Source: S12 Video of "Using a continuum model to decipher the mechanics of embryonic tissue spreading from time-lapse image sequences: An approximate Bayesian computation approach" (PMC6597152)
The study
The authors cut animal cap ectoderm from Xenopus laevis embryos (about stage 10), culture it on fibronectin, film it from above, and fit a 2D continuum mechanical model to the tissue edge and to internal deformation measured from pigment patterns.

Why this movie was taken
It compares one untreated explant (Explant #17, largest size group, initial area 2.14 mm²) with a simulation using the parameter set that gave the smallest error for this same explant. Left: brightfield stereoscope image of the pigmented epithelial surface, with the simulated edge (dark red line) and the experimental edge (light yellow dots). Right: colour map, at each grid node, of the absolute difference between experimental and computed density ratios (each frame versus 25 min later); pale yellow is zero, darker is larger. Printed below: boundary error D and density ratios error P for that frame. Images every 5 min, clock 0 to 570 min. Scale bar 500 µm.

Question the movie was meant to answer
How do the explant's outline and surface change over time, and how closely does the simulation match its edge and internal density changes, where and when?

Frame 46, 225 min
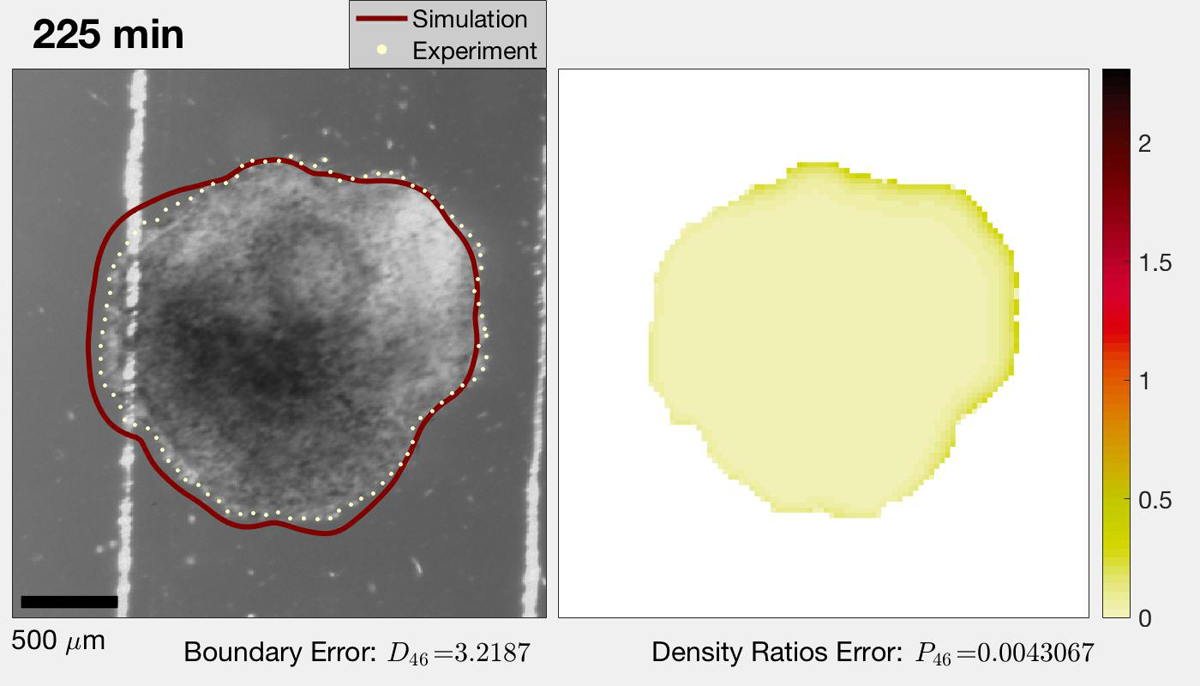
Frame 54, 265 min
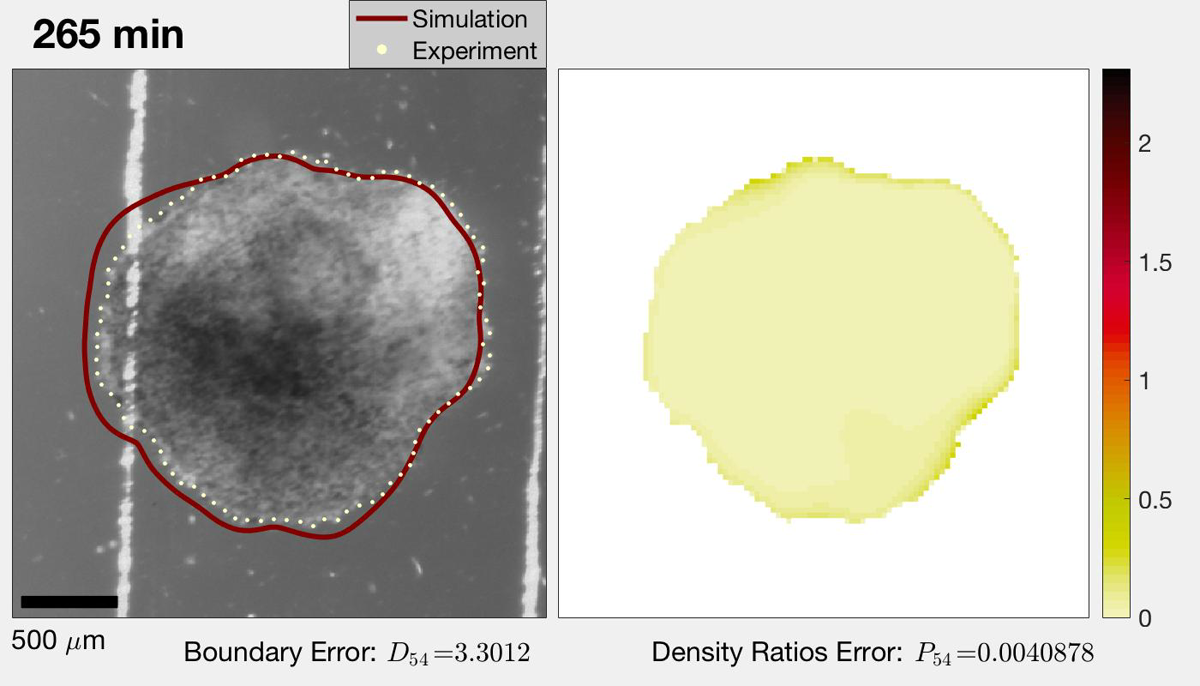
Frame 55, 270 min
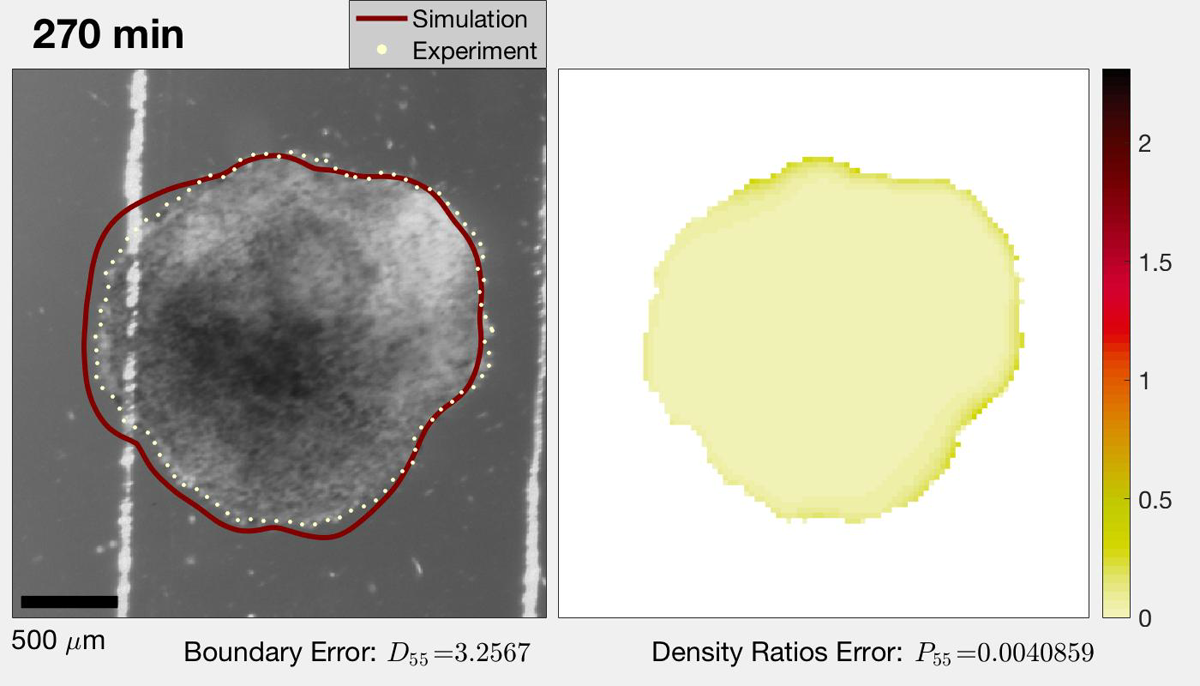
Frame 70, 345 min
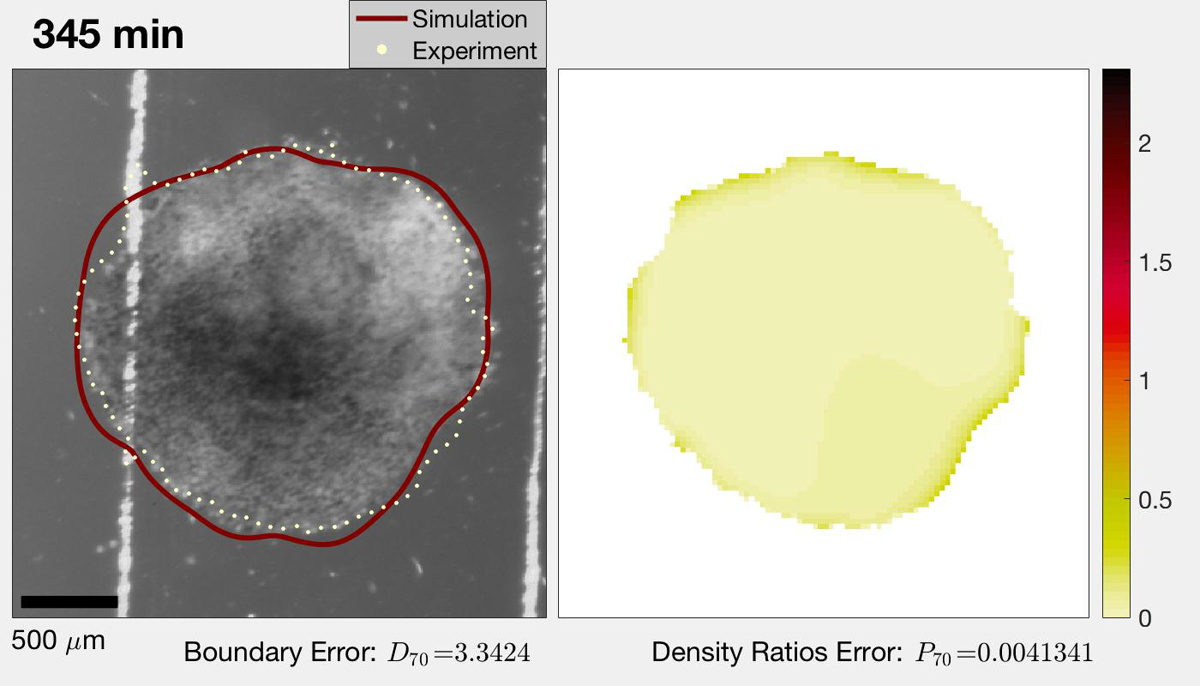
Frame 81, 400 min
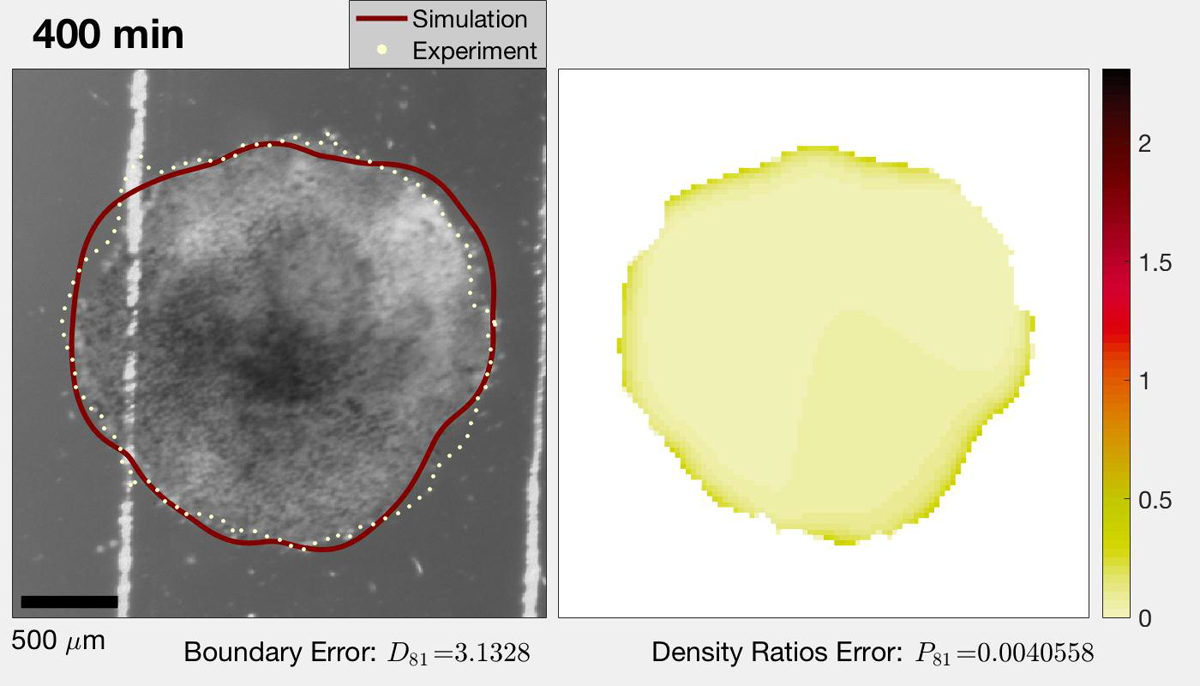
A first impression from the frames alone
One stretch of margin repeatedly tears loose and recoils while the rest of the rim holds. Seen in frames and notes: the sheet edge here creeps out, then snaps inward by tens of micrometres within 5-10 min (near 190-195, 270-280, 305-310, 350, 375-380 and 505-510 min). It forms a smooth taut arc and leaves bright clusters outside after some slips. Established: tensed epithelial sheets retract when edge attachment fails. Inference: this is a local stick-slip cycle, with adhesions loading and failing, in the sector that spread first and furthest. Rival causes are patchy fibronectin, damage from the cut, or a disturbance when illumination dimmed near 270 min. That dimming does not explain the other slips. The smooth model edge has no comparable event.

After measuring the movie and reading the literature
Frog tissue edge repeatedly lets go and recoils
In one of six frog-embryo skin explants examined, a single stretch of the spreading edge crept outward and snapped back by tens of micrometres about nine times, while the rest of its edge spread smoothly; why it let go was not tested.

What could not be tested comes first: there is no view of adhesions, forces or the underside, so why the edge lets go is inference. What it does is clear, in one sector of one explant.

A piece of frog ectoderm spreads on fibronectin, pulled outward by its margin and deep cells. In explant #17, the margin between about 10 and 55 degrees, in the pale flank, advances, jumps inward, and advances again. Kymographs show a sawtooth, and pigment features inside the sheet step with it, so this is tissue motion and not a redrawn contour.

Pigment tracking gives about nine episodes, 12 flagged intervals of 114, from 190 to 565 min; the last is weak and the rim value at 345-350 min is doubtful. The larger ones move tissue 130 um inside the rim by 23-35 um, falling to 2-5 um at 530 um. Fast inward blocks number 59 of 1,386 in the sector and 1 of 6,939 elsewhere. The plate stays still to 0.2 px. The first reader's six times are right; the dotted outline's jump at 305-310 min is partly a contour reset.

Motion greatest at the free edge, fading inward, mostly within one frame and not reversed, is what a tensed sheet does when anchorage fails. Smooth arcs with bright clusters outside fit this. Related frog and cultured sheets retract when their attachment is cut. Local contraction, which this tissue can perform, relaxes within a ten-minute cycle; here nothing rebounds. Irregular intervals demonstrate no loading threshold.

Some measurements cut the other way. The largest slip follows a lamp drop by one frame, though inward motion had begun. Three explants with the same lamp trace do not recoil then, but one small recoil in #8 coincides with another #17 slip, and mean motion in all five others is slightly lower at event frames (p=0.05-0.12), probably a time trend.

None of five other explants has a recurring slipping sector, including D, the other largest-group explant. This favours a local defect in coating, cut edge or underlying cells. The authors suspect fibronectin scratches in asymmetric cases and excluded those. They mention no slips in the passages read, and S3D Fig shows three stills; Fig 1's area plots went unopened. Cyclic protrusion and detachment at an adhesive limit is published for cell aggregates. What remains is a clean, apparently unreported instance of a known kind. The movie's smooth model edge shows no matching event.

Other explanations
1. Stage, focus or illumination artefact (about 2%). Against: background displacement <=0.2 px; the rest of the rim moves normally outward at all 12 flagged intervals. For: the lamp drops between 265 and 270 min and the largest slip is one interval later, though inward motion had already begun at 265-270.

2. Shared disturbance of medium or dish (about 7% as cause of most slips; about 20% for 270-275 min). D, #8 and B have the same lamp trace as #17 (frame-difference correlation 0.72-0.84, same drop), consistent with one session; 0 of these 3 recoil at 270-275. For: mean outward motion in all five others is slightly lower at event frames (p=0.05-0.12). This also holds for #14 and C, which do not share the lamp trace, and outward speed rises with time, so a time trend is likelier, but I did not correct for it. #8's recoil coincides with #17's 300-305 min interval; with 12 of 114 intervals flagged, chance is about 10%.

3. Transient epithelial contraction, as triggered by ATP or lysate (about 15%). For: Xenopus ectoderm contracts repeatedly at these stages (PMC12516192). Against: those contractions relax within a 10-min cycle; here there is no rebound, and a bare strip lies at the rim. Five-minute sampling cannot exclude contraction as the trigger of a detachment.

4. Contour redrawing only: excluded by the pigment motion, but it adds to the 305-310 min dot jump.

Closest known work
Nearest, PMC11285874 (opened by passages): cell aggregates on micropatterns protrude past the adhesive boundary, cannot stabilise, retract and detach, cyclically. Same: repeated advance, failure and retraction at an adhesion limit. Differs: individual cells within about 15 um of the edge on gels; here a multicellular arc recoils coherently over about 400 um.

PMC11360141 (opened): reproduces from Davidson et al. 2002 the retraction of Xenopus mesendoderm explants after an integrin a5b1-blocking antibody. Same: a Xenopus sheet on fibronectin recoils when anchorage is lost. Differs: imposed, single, other tissue.

PMC3167843 (opened): an epithelial sheet retracts over >100 um when trypsin frees its edge. Differs: imposed, single.

PMC12516192 (opened): lysate/ATP makes Xenopus ectoderm contract and relax repeatedly; reversible, externally triggered.

Left as new: the spontaneous, repeated, coherent slip of one sector in one Xenopus ectoderm explant, as a described instance. Nine open-access searches found no report of it; paywalled work was not searchable.

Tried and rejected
Edge dots alone as the measure: rejected, because they lag and are redrawn. First scale of 4.13 um/px: wrong, corrected to 5.26 by bar and area. Shared-disturbance test in other explants at event frames: lower mean motion in all five, p=0.05-0.12, confounded by time. Background change at event frames: two clean regions stay near or within their usual range, one with a late rise at the last two events; several early events in region 1 sit at about its 95th percentile; the third region is overrun by tissue. #8 and B inward hits inspected: one small recoil in #8, none clear in B. Bright clusters: nature not resolvable. A loading or stretch threshold before slips: not established.

